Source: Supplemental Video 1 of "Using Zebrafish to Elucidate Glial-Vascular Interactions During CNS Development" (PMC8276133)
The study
The authors use transgenic zebrafish to image glial cells and blood vessels in the living, developing brain. They ask how different glial populations relate to brain vessels, and use drugs and cell ablation to test these relationships.

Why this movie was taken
It is part of the basic description of olig2+ glia near vessels; no drug treatment is mentioned. It is a live confocal time-lapse of a Tg(olig2:dsRed;fli1a:eGFP)y1 zebrafish, in a single two-colour panel. Red (dsRed) marks olig2+ cells; green (eGFP) marks blood vessels. Larvae in this study were anaesthetised and embedded in agarose for imaging. The movie covers about 77 to 99 hours post-fertilization in 48 frames, so roughly 28 min per frame if evenly spaced (interval not stated). The exact brain region, the scale, and whether frames are projections or single planes are not given. No clock or scale bar is visible in the first and last frames.

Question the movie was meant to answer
What do individual olig2+ cells do over this period, in position and shape, and how do they relate to nearby vessels?

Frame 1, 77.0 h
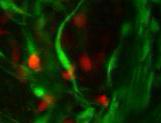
The brain of this 3-day-old larva is still gaining both its vessels and its oligodendrocyte lineage. The fli1a:eGFP reporter fills endothelial cells, which line the vessels that bring oxygen to growing neural tissue. The olig2:dsRed reporter labels oligodendrocyte precursors and their progeny, but in other zebrafish work it also labels some neurons and progenitors, so a labelled soma alone does not establish fate. Precursors elsewhere in the CNS probe their surroundings with motile processes, migrate, divide, and may later myelinate axons; in mouse, they can crawl along vessels. The movie asks whether these cells move or change shape, and whether vessels guide them.

At this start, the olig2+ cells are scattered, compact, round-to-oval somata without clearly resolved processes, though fine ones could be too dim to see. Several lie beside endothelium: one or two touch the curved central vessel just below its thick, bright stretch, probably an endothelial cell body, and a strongly labelled cell sits at the end of another endothelial segment. Others, such as the oval cell beside the central vessel, lie free in the parenchyma. Mixed signal where markers meet suggests close apposition, but overlap in depth could mimic contact. One frame cannot tell attachment from chance proximity.

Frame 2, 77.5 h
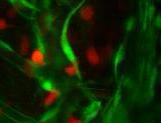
Most olig2+ cells hold their places relative to the vessels over this half hour. The central vessel, the oval parenchymal cell beside it and the lower cell abutting a rounded endothelial profile all shift together by about a cell's width, so this is specimen drift, not migration.

Two cells depart slightly from that common motion. The strongly labelled soma now lies against the flank of its endothelial segment rather than at its end, with a small point on its lower edge, and the soma at the central vessel sits more distinctly to one side. Probably these precursors are adjusting their adhesion and extending short processes, although a change in focal depth could give the same offsets.

The mixed signal on the central vessel has thinned, suggesting that part of the earlier contact was overlap in depth. The bright cell near the right-hand vessels has vanished from its expected position; with the lower vessel also fainter, it more likely left the imaged depth than died.

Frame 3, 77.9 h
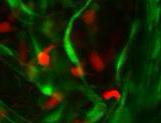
The strongly labelled olig2+ cell is now extending a process, the first clear protrusion in the movie. In about half an hour a tapering arm roughly one soma diameter long has appeared on its upper side, while the small point on its lower edge has gone. The soma still touches the end of its endothelial segment, but the arm runs off into the parenchyma, toward the central vessel without reaching it. Growth at this speed fits actin-driven probing by a precursor, probably followed by microtubule entry if the arm persists; an existing process coming into focus could look similar.

A bright, bent olig2+ cell is again visible beside the right-hand vessels, supporting a change in imaged depth over death, though a newly arrived cell is possible. Its two lobes could be one curved cell or two touching cells.

The other somata mostly follow the shared drift. Mixed signal has returned at the central vessel, so its fluctuation says little about changing contact.

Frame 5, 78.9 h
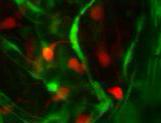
The strongly labelled olig2+ cell now spans the gap to the central vessel: its arm first shortened and thinned, then a fine process extended to the vessel's flank, while the soma barely moved relative to the endothelium. Withdrawal followed by regrowth fits a precursor sampling its surroundings through actin-based protrusion. The fine tip could have been present but out of focus earlier, and whether it adheres to the vessel or passes above or below is unresolved.

The central vessel is moving too: its bright endothelial body has shifted up-vessel by roughly two-thirds of the strong cell's soma diameter relative to the oval parenchymal cell, leaving a thinner strand behind. An endothelial cell relocating along the wall would do this, though a change of section could add to it.

The olig2+ soma at that vessel has pulled away by roughly a cell's width against the shared drift, elongating first, then rounding with a dimmer lobe still reaching the endothelium. The cell body may be moving while a trailing part keeps contact, although a second or dividing cell could look similar.

Beside the right-hand vessels, the bent cell has contracted in place into a wedge pointing toward the central vessel, favouring one deformable cell over two.

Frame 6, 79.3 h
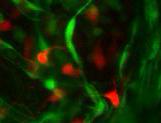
The olig2+ cells are mostly reshaping in place, and the one beside the right-hand vessels changes most. It has spread from a compact wedge into an angular, multipolar body, with one corner toward the central vessel, another drawn out below, and a fine new process rising into the gap beside the right-hand vessel. Its soma largely follows the tissue drift, so this is probably a precursor probing several directions before committing to one, although better focus could add to its apparent size and reveal an existing process.

The strongly labelled cell keeps its fine process to the central vessel's flank. Persistence across two frames fits a partly stabilised process, perhaps adherent at its tip, but overlap in depth still cannot be excluded. The vessel's bright endothelial body continues up-vessel by about half a soma diameter while that process keeps its place, so the tip is not simply carried along by the moving endothelial cell.

At the central vessel, the other soma has rounded up and its dimmer lobe has narrowed but still reaches the endothelium. That fits a trailing connection; no separation into two daughter cells is visible.

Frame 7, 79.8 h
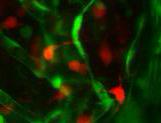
The strongly labelled olig2+ cell is maintaining its bridge to the central vessel. Its process has lasted about an hour, and its outer half is now more distinct and straighter where it meets the vessel's flank, while the soma has become a smoother oval and mostly follows the tissue drift. A slack, arched process that straightens fits a tip gaining adhesion and coming under tension, probably through actomyosin, but the outer half could simply have come into better focus. The soma is not yet being pulled toward the vessel.

Beside the right-hand vessels, the angular cell has rounded partly, keeping its corner toward the central vessel and a shorter upper process. A faint strand now trails below it, so it is still redistributing its protrusions rather than migrating.

At the central vessel, the dimmer lobe has broadened again. This weakens my reading of a narrowing trailing connection and makes a second, deeper cell more plausible.

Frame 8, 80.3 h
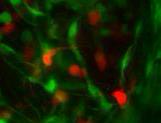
The strongly labelled olig2+ cell is shifting its contents into the process that bridges to the central vessel. The base of the process has thickened into a broad arm, giving the cell a comma shape, and the soma now lags behind the tissue drift, slightly narrowing the gap to the vessel. That fits early movement of the cell body along a leading process, probably driven by actomyosin, though one small step is not yet migration. The fine outer part is dimmer but still reaches the vessel; the vessel has dimmed too, so focus probably changed.

Beside the right-hand vessels, the angular cell has become a smoother wedge, without its upper process or lower strand, and has shifted away from the central vessel toward the right-hand one. Retracting processes before a change of direction would fit, but thin strands could simply have left focus.

At the central vessel, the dimmer lobe is now more compact and set off by a notch, adding weight to a second cell over a trailing connection.

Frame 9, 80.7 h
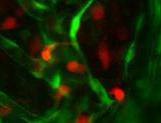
The strongly labelled olig2+ cell keeps its process to the central vessel, but its soma has not followed. The gap has widened slightly and the thick base of the arm has narrowed, so my reading of early soma movement along a leading process now looks wrong. The broad arm was probably a transient swelling or a focus effect. A fine, nearly straight link lasting about two hours fits a maintained exploratory contact, perhaps adherent at its tip.

Beside the right-hand vessels, the wedge-shaped cell has rounded and reversed, moving closer to the central vessel's lower end with a small point leading. That fits a precursor still sampling directions.

At the central vessel, the bright soma and its dimmer partner have both shifted away from the endothelium, and the partner now looks like a separate rounded body, favouring two cells.

These three cells share one direction of offset while other olig2+ cells follow the vessels, so tissue shear at one depth could explain part of it.

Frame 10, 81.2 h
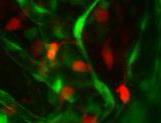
The strongly labelled olig2+ cell is reshaping along the axis of its bridge. Its soma has lengthened toward the process, and a broad lobe now occupies the place of the tapering base, while a fainter fine link still reaches the central vessel's flank. Cytoplasm, or perhaps the nucleus, is probably flowing into the base, although the same swelling reversed once before, so I would not call this migration.

Beside the right-hand vessels, the rounded cell has stretched into a spindle with a blunt shoulder toward the central vessel. A fine process again rises toward the lower end of the right-hand vessel. The repeated loss and return of protrusions on this side fits exploratory probing, with focus still a contributor.

At the central vessel, the soma is closer to the endothelium and its partner has flattened into a taper touching it, so the two-cell reading is again uncertain. All three cells have moved slightly back toward their earlier positions relative to the vessels, which strengthens tissue shear over active retreat as the explanation for the last offset.

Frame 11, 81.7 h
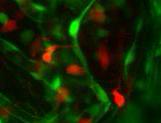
The strongly labelled olig2+ cell is redistributing its volume between soma and process without advancing along its bridge. A compact, rounded soma now sits at the end away from the central vessel, joined through a neck to a bent arm, and the fine link is more distinct and still ends at the vessel's flank. The nucleus probably remains in that rounded soma, so the elongation I read as flow into the base did not lead to soma translocation. The link has persisted for nearly three hours, which favours a maintained process, although adhesion to the endothelium is unproven.

Beside the right-hand vessels, the olig2+ cell has changed from a spindle to a rounded body with a blunt lobe angled toward the central vessel, while its fine upper process is still faintly visible. At the central vessel, soma and partner now form one tapered profile reaching the endothelium, which favours a single cell with a short process.

All three somata are again displaced in a similar direction relative to the vessels, so tissue shear probably contributes to these offsets.

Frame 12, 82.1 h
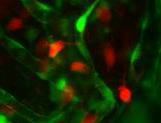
The strongly labelled olig2+ cell is again moving volume toward its bridge without shortening it. The rounded rear soma has narrowed to a blunt tail, and most of the cell now fills a broad lobe at the base of the process. The fine link keeps about the same length and still ends at the central vessel's flank. This swelling has now come and gone repeatedly, so my placing of the nucleus in the rear soma is uncertain. The nucleus and cytoplasm may be shuttling within a cell that stays anchored, although a change in focal depth could shift the apparent bulk.

Beside the right-hand vessels, the olig2+ cell has withdrawn its blunt lobe and rounded up, but its fine upper process remains. Short lobes seem to turn over faster than thin processes.

The soma at the central vessel now shows a small gap from the endothelium, but the vessel has dimmed there, so detachment is unproven. Other somata largely follow the drift.

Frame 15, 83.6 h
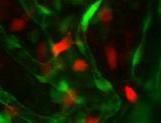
The strongly labelled olig2+ cell is drawing nearer to the central vessel, and its visible bridge has shortened by roughly half. The gap closed gradually as the cell went from triangular to a compact rod aligned obliquely with the bridge. The process tip hardly moved relative to the oval parenchymal cell, so most of the closing is on the soma side; contraction along an adherent process could do this, although the bright cell beside the right-hand vessels shifted slightly the same way, so shear may contribute. A small second process rises from the cell's front, so it is still probing.

After holding still, the bright, compact endothelial body has stretched out and moved a further soma diameter or so up the central vessel. This fits an endothelial cell relocating along the wall. Below it, the vessel now resolves into two fine walls around a darker core, with a separate endothelial bulge farther down. A lumen would explain the walls, but a section through mid-vessel would look similar.

The lower soma beside this vessel has lost its taper and stayed round and separate, making retraction more likely. The cell beside the right-hand vessels has become a spindle and lost its upper process, so thin processes are less durable than I suggested.

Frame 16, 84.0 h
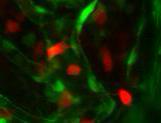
The endothelium of the central vessel, more than the glia, changed over this half hour. Its lower bulge has gone from a broad swelling to a form stretched along the vessel, with its brightest part up-vessel of where shared drift would put it, and the bright body above has also advanced up-vessel by a little under half a soma diameter. Two cells shifting the same way suggests endothelial cells or their nuclei moving along the wall, but a new section depth could give similar profiles. The two walls are no longer clearly resolved, which makes focus a likelier explanation than lumen widening for last interval's appearance.

The strongly labelled olig2+ cell has thickened the base of its bridge into a cone aimed at the central vessel. Its soma has not advanced, so traction toward the vessel is not evident in this step.

Beside the right-hand vessels, the spindle has broadened into an egg shape with a point toward the central vessel's lower end. A very faint thread may cross that gap, suggesting renewed probing, but contact is uncertain. The other somata largely follow the drift.

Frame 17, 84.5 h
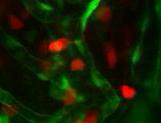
The strongly labelled olig2+ cell has taken up the cone at the base of its bridge, leaving a rounded, slightly bilobed soma joined by a fine thread to the central vessel's flank. The soma lags slightly behind the tissue drift, so the gap has widened a little, but it remains shorter than at 82.1 h. The link therefore seems to lengthen and shorten with the cell's shape, and the recent approach is only partly reversed; whether the cell is being drawn toward the vessel is still open. A tether remaining at the same flank fits tip adhesion, still unproven.

Beside the right-hand vessels, the olig2+ cell has shortened from an egg shape to a compact, notched body, mainly by drawing in its end away from the central vessel. The faint thread toward that vessel is no longer clear, so renewed contact gains no support.

The central vessel's endothelial bulge has stayed stretched along the wall and follows the drift, favouring a real shape over a momentary section. Most other olig2+ somata also keep their places relative to the vessels.

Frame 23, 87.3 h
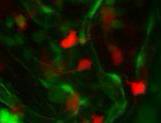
The strongly labelled olig2+ cell has branched and moved closer to the central vessel. Its front first tapered along the bridge, then forked: a knobbed branch rose from the neck while the fine thread kept to the vessel. That branch thickened and merged into a bean-shaped body, whose edge now nearly touches the vessel's mixed-signal spot. The soma centre has come about half a soma diameter nearer its contact, mostly by 86 h, while the contact stayed within a few pixels' reach of the oval and lower cells. Soma movement along an anchored process fits, but the bright cell beside the right-hand vessels shifted in parallel, so shear at one depth may explain part.

That second cell became triangular, then multipolar, with a thin process toward the central vessel and fainter ones above and below, resuming its exploration. The lower soma beside the central vessel grew a pointed corner that now continues as a long fine process away from the endothelium, so not all probing is vessel-directed, although the process may have come into focus.

The bright upper endothelial body has drawn out into a thin strand at the edge of view. The lower bulge broadened, then flattened into a bright cap along the vessel's outer bend. Between them, paired walls have persisted for over an hour, which favours a real lumen there.

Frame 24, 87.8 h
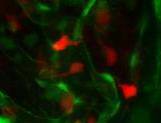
The strongly labelled olig2+ cell has drawn some of its volume back from the central vessel while leaving a process at the vessel's flank. Last interval's bean-shaped body has become an oblique, tapered soma, and a short process, stouter than the earlier thread, spans the reopened gap. The retreat is small: the soma is still nearer its contact than at 84.5 h, so part of the approach has held. Cytoplasm probably flowed back from the front, leaving behind a part that may be adherent. The two neighbouring bright cells show a similar small offset from the vessels, so shear or a depth change may contribute.

The cell beside the right-hand vessels has thickened its fine process into a short cone, still aimed at the central vessel, while its lower strand has faded. The lower soma keeps its long process away from the endothelium, now broader at its base, which supports a real extension.

The central vessel's paired walls have merged into a broad endothelial profile beside the strongly labelled cell. A section grazing the wall would explain this without lumen collapse, while the bright endothelial cap below persists.

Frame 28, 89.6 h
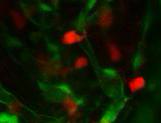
The strongly labelled olig2+ cell has closed its gap to the central vessel again, this time partly by pulling in its rear. Its process first thickened into a cone, the cell stretched along that axis, and then its trailing end shortened, leaving a compact soma on a short neck at the same flank. This sequence fits adhesion at the front and actomyosin contraction at the back. Retreats so far have been partial, and the distance from soma centre to contact is now about half what it was at 79–82 h, roughly one soma diameter gained. Slow advance along the process is therefore plausible, although tissue shear could contribute.

The cell beside the right-hand vessels did the opposite: it drew its cone into a fine process toward the central vessel, broadened it to a wedge, then withdrew it and became blocky. The lower soma has rounded up and its process has thinned, but a faint bridge still joins it to the dim patch beyond. That keeps one extended cell likely, with a second, deeper cell possible.

The central vessel's paired walls have reappeared and persisted for about an hour down to the endothelial cap, supporting a continuous lumen, although focus affects their visibility.

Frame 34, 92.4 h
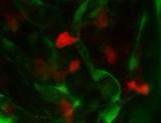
The olig2+ cell beside the right-hand vessels is pulling its body into two lobes, its largest reshaping so far. It rounded up, became a wedge with a point away from the central vessel, stretched into a rod, and over the last hour narrowed at a waist. Rounding, elongation and constriction fit a dividing precursor, but the rod lasted longer than cytokinesis usually takes and no separation is visible; a cell moving its nucleus and cytoplasm along a new process could look the same.

The strongly labelled cell lengthened and shortened its neck at the same vessel flank, but its soma has stayed close to the contact for these three hours, so the last approach has held. The lower soma has become tapered, and its link to the dim patch away from the vessel is brighter and broader.

At the central vessel's bend, the endothelial cap gave way within one frame to a broad sheet, too abruptly to exclude a depth change. The sheet then gradually condensed into a triangular body, probably nuclear, continuous with a thin arched wall reaching the lower vessel. The arch persists around a darker space, but whether that is lumen or tissue between vessels is unresolved.

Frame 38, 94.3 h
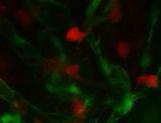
The olig2+ cell beside the right-hand vessels did not divide. Its waist filled within half an hour, and it stayed a single body with a bulky rear, probably holding the nucleus, and an arm toward the central vessel that ends as a taper. My division reading now looks wrong; the lobes were probably cytoplasm shifting along a process.

The lower soma made the largest single step of any glial cell here: it moved about one and a half of its own widths away from the central vessel against the drift, mostly within the first half hour. It landed at the far end of the process it had held since 87.3 h, with a faint tail left toward the vessel, then lost the tail and became triangular. This fits saltatory migration, in which the soma moves into an established process and pulls in its tail. The dim patch already lay there, so a second cell coming into focus remains possible.

The strongly labelled cell rounded up but kept its short process at the same flank.

The endothelial triangle narrowed into a spindle along the wall while the arch faded. Below, the brightening endothelium bears fine spikes toward the right-hand vessels, probably filopodia of a sprouting cell, although changed depth contributes.

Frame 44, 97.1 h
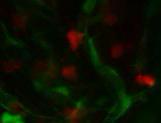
The central vessel now reads as one continuous endothelial tube. The space beneath the arched wall filled with endothelial signal within the first half hour, and the spindle-shaped bulge merged into a smooth band running from beside the strongly labelled cell to the lower endothelium. Over the last hour the brightest part of that band moved up-vessel by about a soma diameter, the same direction the earlier bright body took, so another endothelial nucleus may be relocating. The filling favours the arch as the outer wall of a wide segment, with its dark space probably lumen, although a section grazing the wall adds to it. A fine endothelial fork near the upper end lasted about two hours and then disappeared, fitting filopodial retraction.

The strongly labelled olig2+ cell kept its short process at the vessel's flank while growing a second from its lower side. That faint stub thickened within half an hour and has persisted, making the soma a wedge, so the cell extends into parenchyma without giving up its vessel-side process.

The lower soma lost its tail and rounded up without moving further. The cell beside the right-hand vessels thinned and then rethickened its arm; mixed signal at its rear suggests, but does not prove, contact with the endothelial extension.

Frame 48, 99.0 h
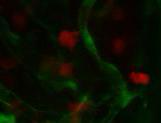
The strongly labelled olig2+ cell keeps its short process at the central vessel's flank while drawing its newer, lower process back into the soma. The wedge broadened within the first hour and is now a bulky, rounded body with only a small lower corner. Its summed signal is unchanged as it broadens, so material is being redistributed rather than lost from view. Retraction of a branch that found no stable partner would fit. The gradual dimming is shared by both reporters across the field, probably bleaching.

Beside the right-hand vessels, the olig2+ cell has thickened its tapered arm into a blocky rod. The mixed signal at its rear faded over the last hour as the nearby endothelial extension shortened or left focus, which weakens my suggestion of contact.

The central vessel's upper gap now shows paired walls joining it to the segment above, supporting a continuous lumen; a compact, probably nuclear bulge has settled just below them, beside the strongly labelled cell.

Over 22 hours no olig2+ soma visibly crawled along a vessel. One drew about a soma diameter closer to the vessel contact it kept, and another stepped away from the vessel, while the rest mostly reshaped; adhesion at the contact remains unproven.

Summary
In the day-3 to day-4 larval brain, olig2+ glia keep reshaping, with only short net moves, while nearby endothelium travels and remodels. From 77.9 h the strongly labelled cell extends an arm, which by 78.9 h reaches the central vessel's flank as a fine process. The process branches and fluctuates, but the distance from soma centre to contact falls from about two soma diameters at 79–82 h to about one by 86–90 h, and stays there to 99 h. Through 92 h the contact kept its place relative to the oval and lower cells, so the vessel did not simply shift toward the soma; the bright cell beside the right-hand vessels moved roughly in parallel until about 89 h, so tissue shear may contribute. That cell cycled through wedge, spindle and rod shapes without dividing. The lower soma left the vessel in two steps, before 79 h and near 92.9 h. On the central vessel, a bright endothelial body moved up-vessel by about three soma diameters from 77.5 to 84.5 h, and the segment below became a wider band, probably lumenised. Drift, changing depth and a general fading of both reporters limit finer readings.

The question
Partly answered. Individual olig2+ cells extend and retract processes within about half an hour. None visibly crawls along a vessel. Vessel relations differ: one cell keeps a vessel-side process for about 20 h (79.8, 82.1, 87.8 and 99.0 h) and moves closer along it, another leaves the vessel (compare 77.0, 79.8 and 94.3 h), and the oval cell stays in parenchyma throughout. Shape change is clear. Translocation is likely but short, with shear possible for the first cell and replacement by a second cell possible for the other. True contact is not resolved, since depth overlap could mimic it. Whether vessels guide these cells cannot be judged from one untreated region.

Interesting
First, the strongly labelled cell's vessel-side process outlasted its other branches, and its soma ended about one soma diameter nearer the contact. Endothelium may stabilise selected processes that then pull the soma in, or the tip may rest on a neighbouring cell. Persistence: fairly sure; active pulling: unsure. High-resolution stacks with a membrane reporter, followed by laser-cutting the process to look for recoil, would test it.

Second, the lower soma extended a process away from the vessel by 87.3 h and jumped about one and a half cell widths to its far end near 92.9 h, leaving a brief tail. This looks like saltatory migration away from a vessel; in mouse, precursors detach from vessels as they differentiate (PMC10069068). Moderately sure, because a second cell could have replaced it in focus. Photoconverting single cells and adding a maturation reporter such as mbp would test it.

Third, the biggest traveller was endothelial. The bright body moved up the central vessel, paused from 79.3 to 82.1 h, then moved on, and the band's brightest part shifted the same way near 97 h. In zebrafish midbrain, endothelial cells migrate between segments as flow remodels the network (PMC3419171), but no pruning or flow is shown here. Fairly sure of the movement, unsure of its cause; a moving section through a tilted vessel, or another fli1a-labelled cell, is not excluded. A nuclear endothelial reporter with a circulating tracer would separate these.

